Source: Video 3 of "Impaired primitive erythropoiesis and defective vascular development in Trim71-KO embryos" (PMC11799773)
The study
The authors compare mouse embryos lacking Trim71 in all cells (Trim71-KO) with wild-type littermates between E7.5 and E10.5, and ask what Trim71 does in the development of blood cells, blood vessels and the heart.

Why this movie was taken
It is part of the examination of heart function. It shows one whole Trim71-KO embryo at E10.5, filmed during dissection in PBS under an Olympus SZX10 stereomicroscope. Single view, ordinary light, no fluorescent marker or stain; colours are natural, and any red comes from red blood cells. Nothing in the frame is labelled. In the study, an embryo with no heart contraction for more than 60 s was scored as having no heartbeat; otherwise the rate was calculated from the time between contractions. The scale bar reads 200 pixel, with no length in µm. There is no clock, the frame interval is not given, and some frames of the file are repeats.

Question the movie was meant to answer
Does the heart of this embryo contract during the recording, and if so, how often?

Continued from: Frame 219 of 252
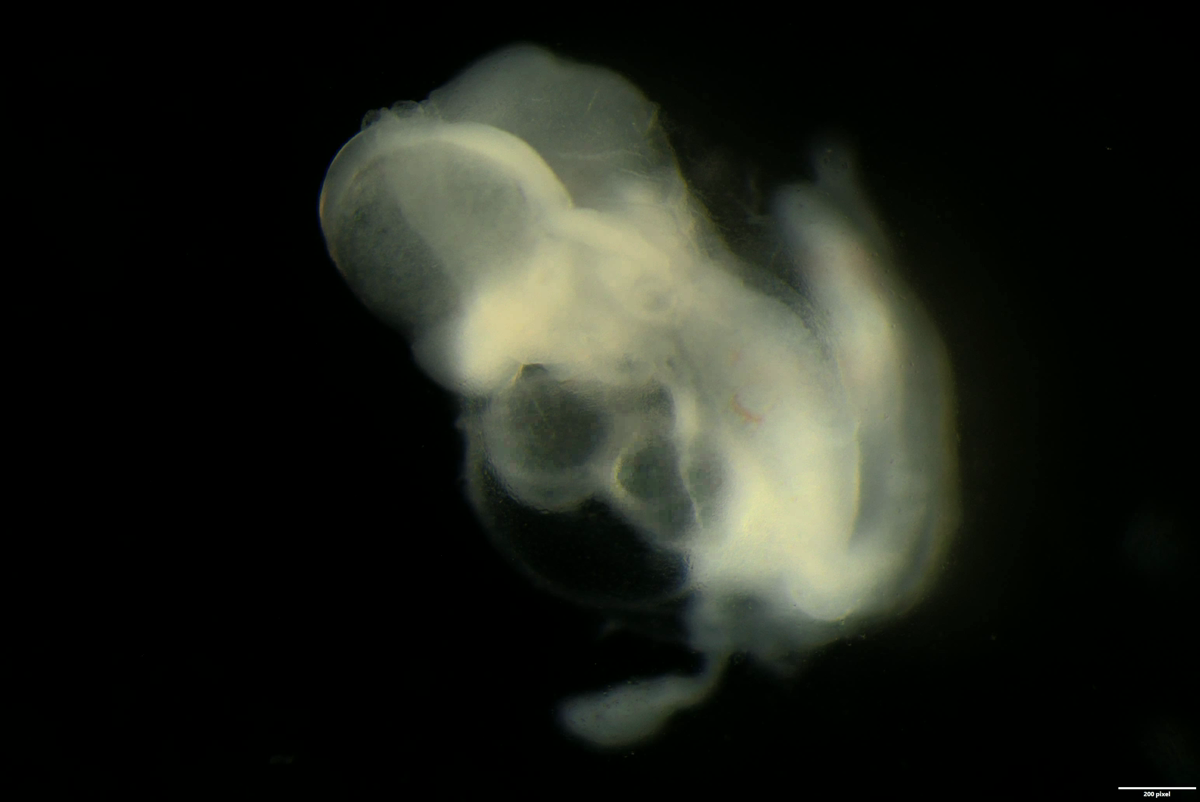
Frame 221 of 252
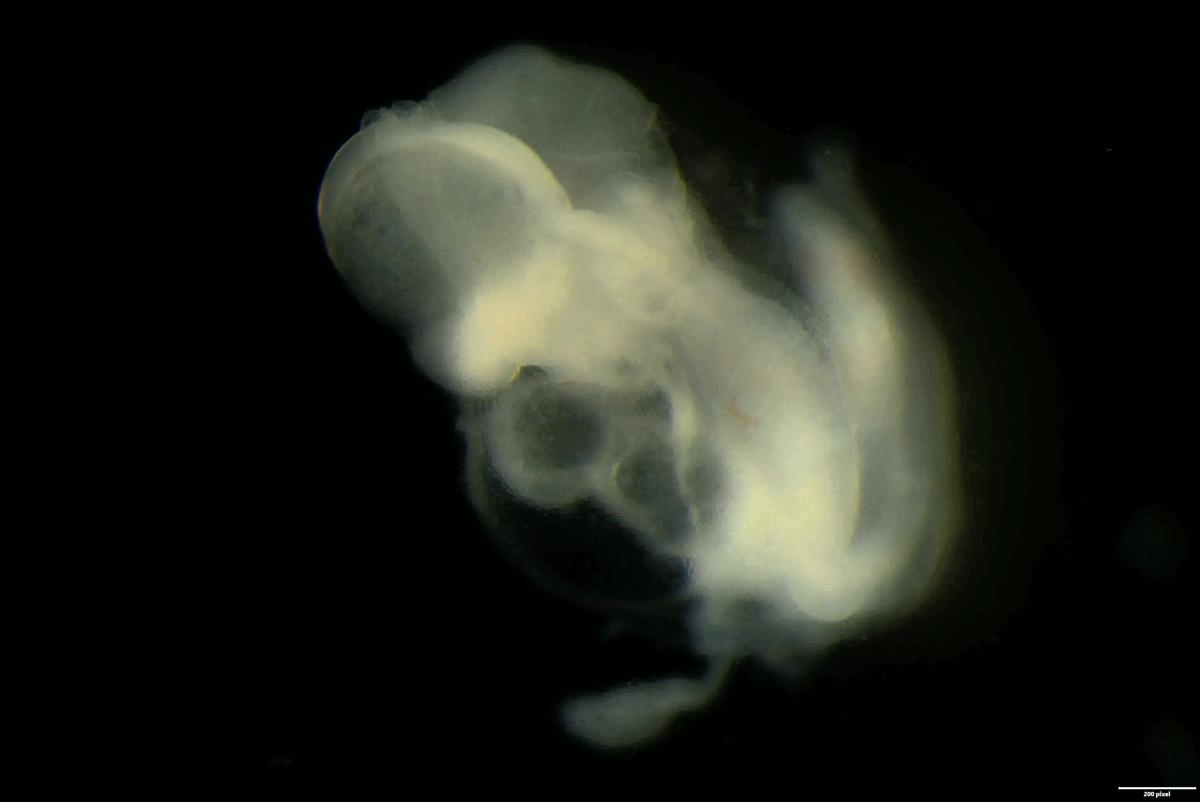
The third contraction passes from the nearer to the farther chamber, in the same order as the first two. The chamber nearer the trunk is at its narrowest at frames 220 to 221, while the farther one just begins to shorten at frame 220. By frame 221 the farther cavity has clearly shrunk inside a thick, blurred rim and its lower margin lifts toward the head. The image also softens in this frame, but the walls move as they did in the earlier beats. Head and trunk start to move apart, again as if tugged by the heart.

The farther chamber follows the nearer one by about four frames, as in both earlier beats. Three matching sequences strengthen the case for pacemaker impulses reaching the farther chamber after a delay, probably atrium to ventricle. An unchanged delay alongside a changing interval suggests that impulses which arrive are conducted normally for this heart, and that what varies is how often they start or get through.

The intervals between beats are about 93 and 108 frames, so the rhythm may be irregular or slowing, perhaps from cooling. The red streak shifts only with the trunk tissue, with no detectable flow.

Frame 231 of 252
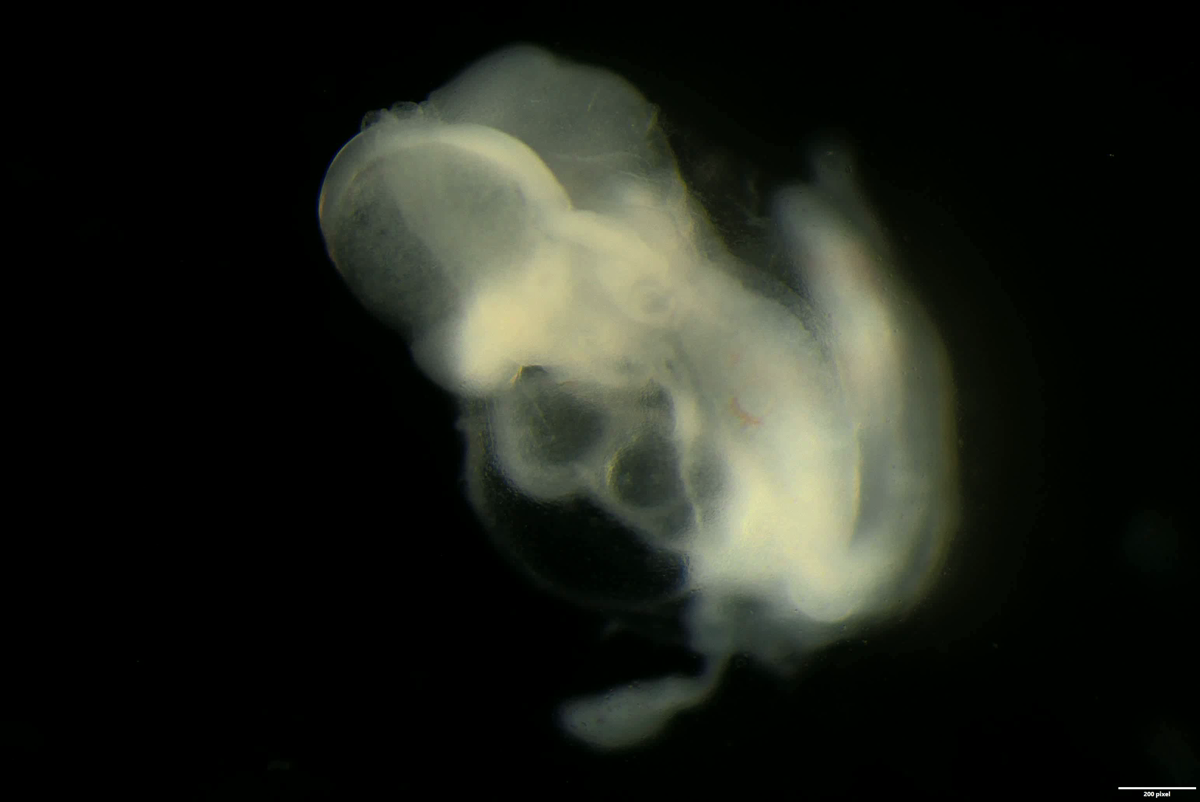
The heart carries its third beat through peak shortening and into early relaxation. From frame 221 to about frame 225 the farther chamber's cavity shrinks further and its lower wall lifts toward the head, while the nearer chamber reopens, rounds up and bulges toward its neighbour. Both nearly hold this shape until about frame 228. By frame 231 the farther cavity is broadening, its lower wall is settling and the nearer chamber's edge is easing back. Head and trunk are pushed a little apart at the peak and start to return with relaxation.

Reversal comes about nine frames after the farther chamber began to shorten and about 13 after the nearer one did, as in both earlier beats. Calcium release and clearance are therefore probably similar from beat to beat, and the long rests point to infrequent triggering. The nearer chamber, probably atrium, could be filling from the veins, but backflow from the contracting farther chamber is also possible; without red cells inside, the direction cannot be seen. The trunk streak moves only with its tissue, without detectable flow.

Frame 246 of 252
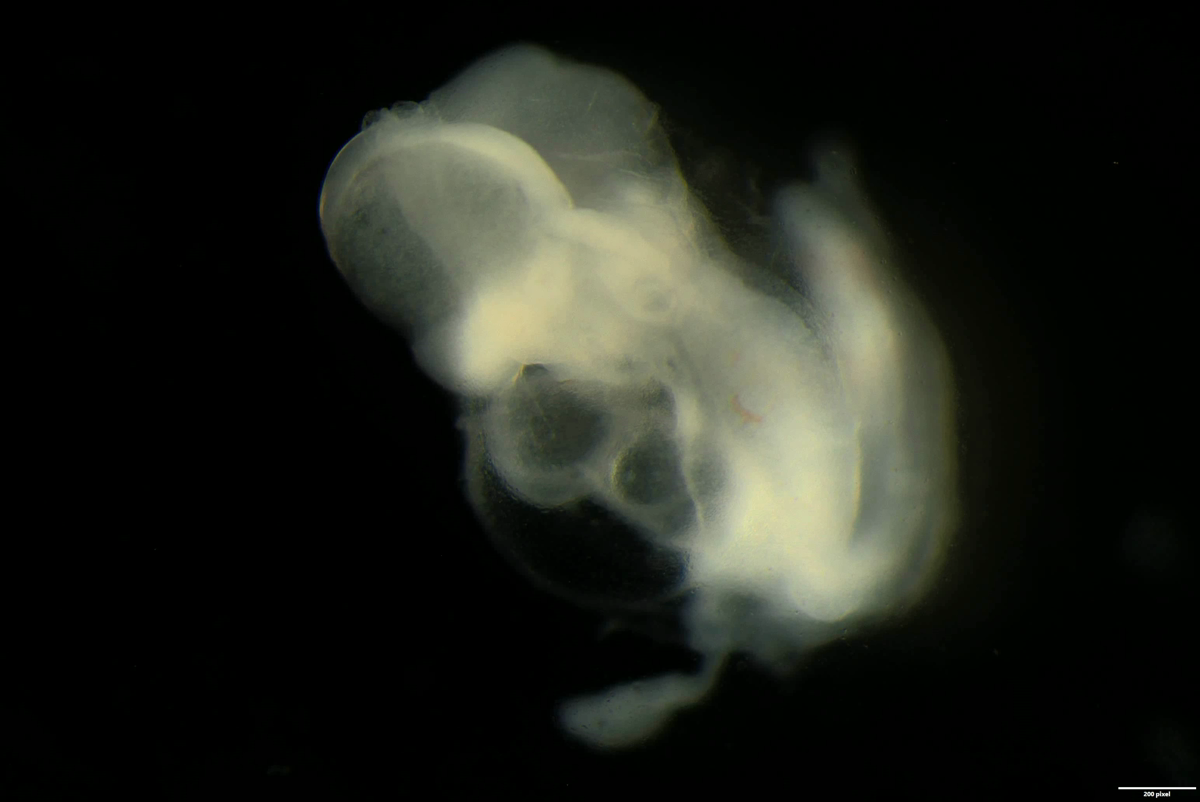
The heart carries on relaxing after its third beat and nears its open resting state. The farther chamber's cavity broadens as its lower wall settles away from the head, and the nearer chamber's facing edge eases back toward the trunk. Most of this is done by about frame 241, and the last part is slower, so the wall is still a little short of its resting position at frame 246. Head and trunk finish swinging back over the same frames. Recovery therefore again outlasts shortening, as in the first two beats. The cardiomyocytes are probably clearing the last calcium while elastic recoil and returning fluid reopen the chambers.

Because the muscle completes each cycle, the long rests probably reflect rare pacemaker impulses, or impulses that often fail to reach the muscle, though cooling in PBS could cause either. At intervals of about 93 and 108 frames, a fourth beat would not be due before the recording ends. This heart contracts, but its rate remains unknown without the frame interval. The red streak stays in its tissue, so three beats have produced no detectable flow there.

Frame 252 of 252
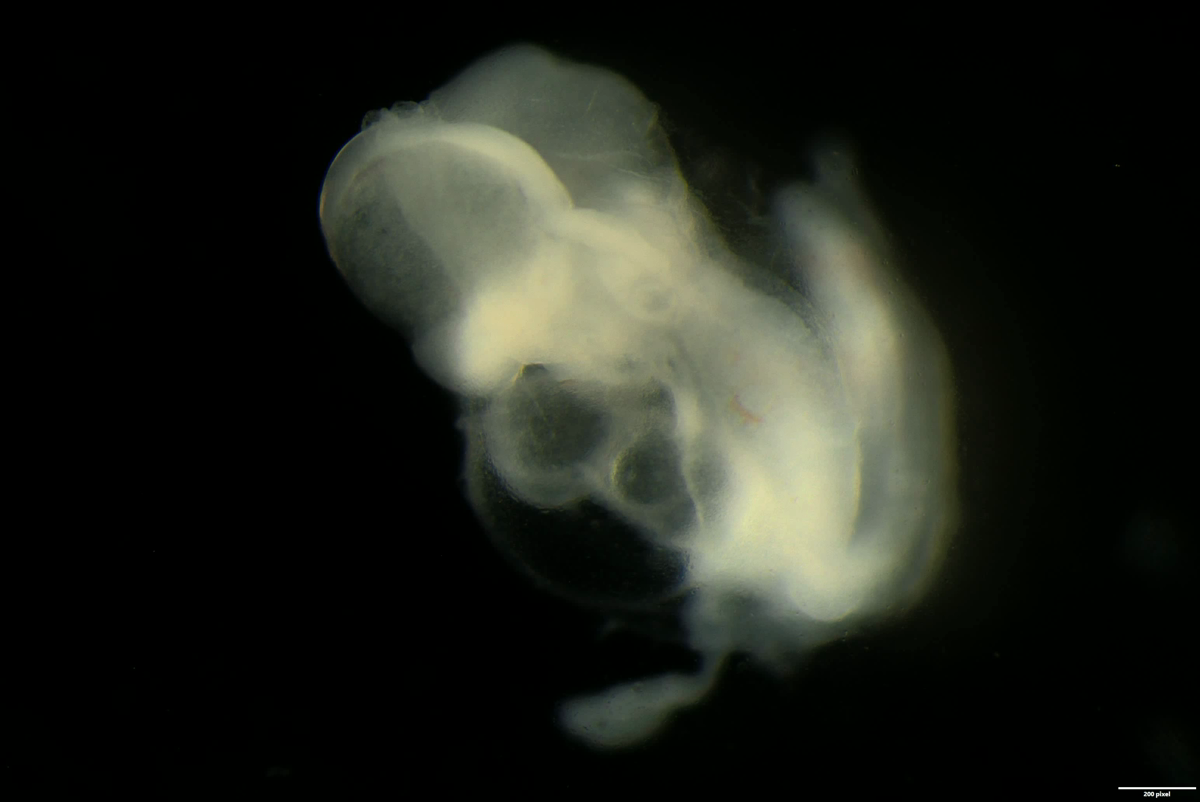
The heart is almost back at rest as the recording ends, with both chambers open and no fourth contraction starting. The nearer chamber and the tissue band hold position from frame 246 to 252, while the farther chamber's lower wall eases the last short distance toward rest. Only about 36 frames have passed since the third beat began, so this fits the earlier slow recoveries and long rests and does not show arrest.

Over the whole movie, this Trim71-KO heart contracts three times, starting in the nearer chamber near frames 15, 108 and 216 and reaching the farther one about four frames later each time. Its muscle can therefore still shorten, recover and pass excitation between chambers, probably from atrium to ventricle. The walls move by similar amounts in each beat, and most of each cycle is rest or slow recovery, which points to infrequent triggering more than to failed contraction. Cooling in PBS could contribute, and this recording holds no wild-type heart for comparison.

Intervals of about 93 and 108 frames cannot become a rate without the frame timing. The red streak never visibly flows, so the beats' pumping effect remains unproven.

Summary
The heart of this Trim71-KO embryo beats rarely but repeatedly. Contractions begin in the chamber nearer the trunk near frames 15, 108 and 216. Each time, that chamber narrows while the farther chamber bulges slightly outward, as if being filled. About four frames later the farther chamber starts to shrink and the nearer one then reopens, so an impulse probably passes from atrium to ventricle after a delay, although the chambers' identities are inferred. In all three beats the farther chamber's shortening reverses about nine frames after it began. Relaxation is slower: more than half the movement is recovered within about six frames of reversal, but the last part takes a further 30 frames or so.

Between beats, both chambers stay open and still. This favours infrequent triggering, from slow pacemaker firing or impulses that often fail to reach the muscle, over muscle locked in contraction. Cooling in PBS could contribute. Each beat also pushes the head and trunk slightly apart, and they swing back as the heart relaxes. The pericardial sac stays distended, the chambers show no red blood, and the one trunk streak, probably red cells held in a vessel, moves only with its tissue and never visibly flows. The heart is almost back at rest by frame 252.

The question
The movie answers this partly. The heart does contract: all three beats show the same order, the same four-frame delay between chambers and similar wall movement, at about frames 15–31, 108–125 and 216–231. No smaller beat appears between them.

How often is known only in frames. The intervals are about 93 and 108. Particles in the fluid drift smoothly throughout, so long runs of repeated frames are unlikely to distort these much. If playback were evenly timed, the longer interval would stay under 60 s for a frame interval below roughly 0.55 s, but the true interval is not given. The movie therefore gives no beats per minute. In the study's wild-type film the heart beats about every 44 frames. If both films had the same frame interval, which is not stated, this heart would beat at a little under half the wild-type rate. The study's film of another Trim71-KO embryo shows slow drift but no contraction, so mutant hearts differ.

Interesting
First, complete beats are separated by long rests, while the delay between chambers and the time to relaxation hardly vary. This could mean slow pacemaker firing or blocked impulses, with contraction and relaxation still working. I am fairly sure of the pattern but not the cause. Calcium or voltage imaging of mutant and wild-type hearts, timed and held at 37 °C, would separate pacemaker failure, conduction block and cooling.

Second, the pericardial sac is distended throughout. This could be oedema from poor circulation, or abnormal drainage or permeability. I am fairly sure of the swelling but unsure of its origin. Comparing earlier stages, with and without heart-specific Trim71 deletion, would show whether weak beating comes first.

Third, three beats move no visible blood, although each one rocks the body. In the wild-type film a heart chamber holds red blood, and here none does. Fluid may slosh between chambers, or back into the inflow, rather than move forward; the vessels may be unconnected; or too few red cells may enter circulation, and blood could also have been lost in dissection. I am sure only that this streak shows no detectable flow. Tracer injected into the heart, Doppler ultrasound before dissection and red cell counts would test these explanations.

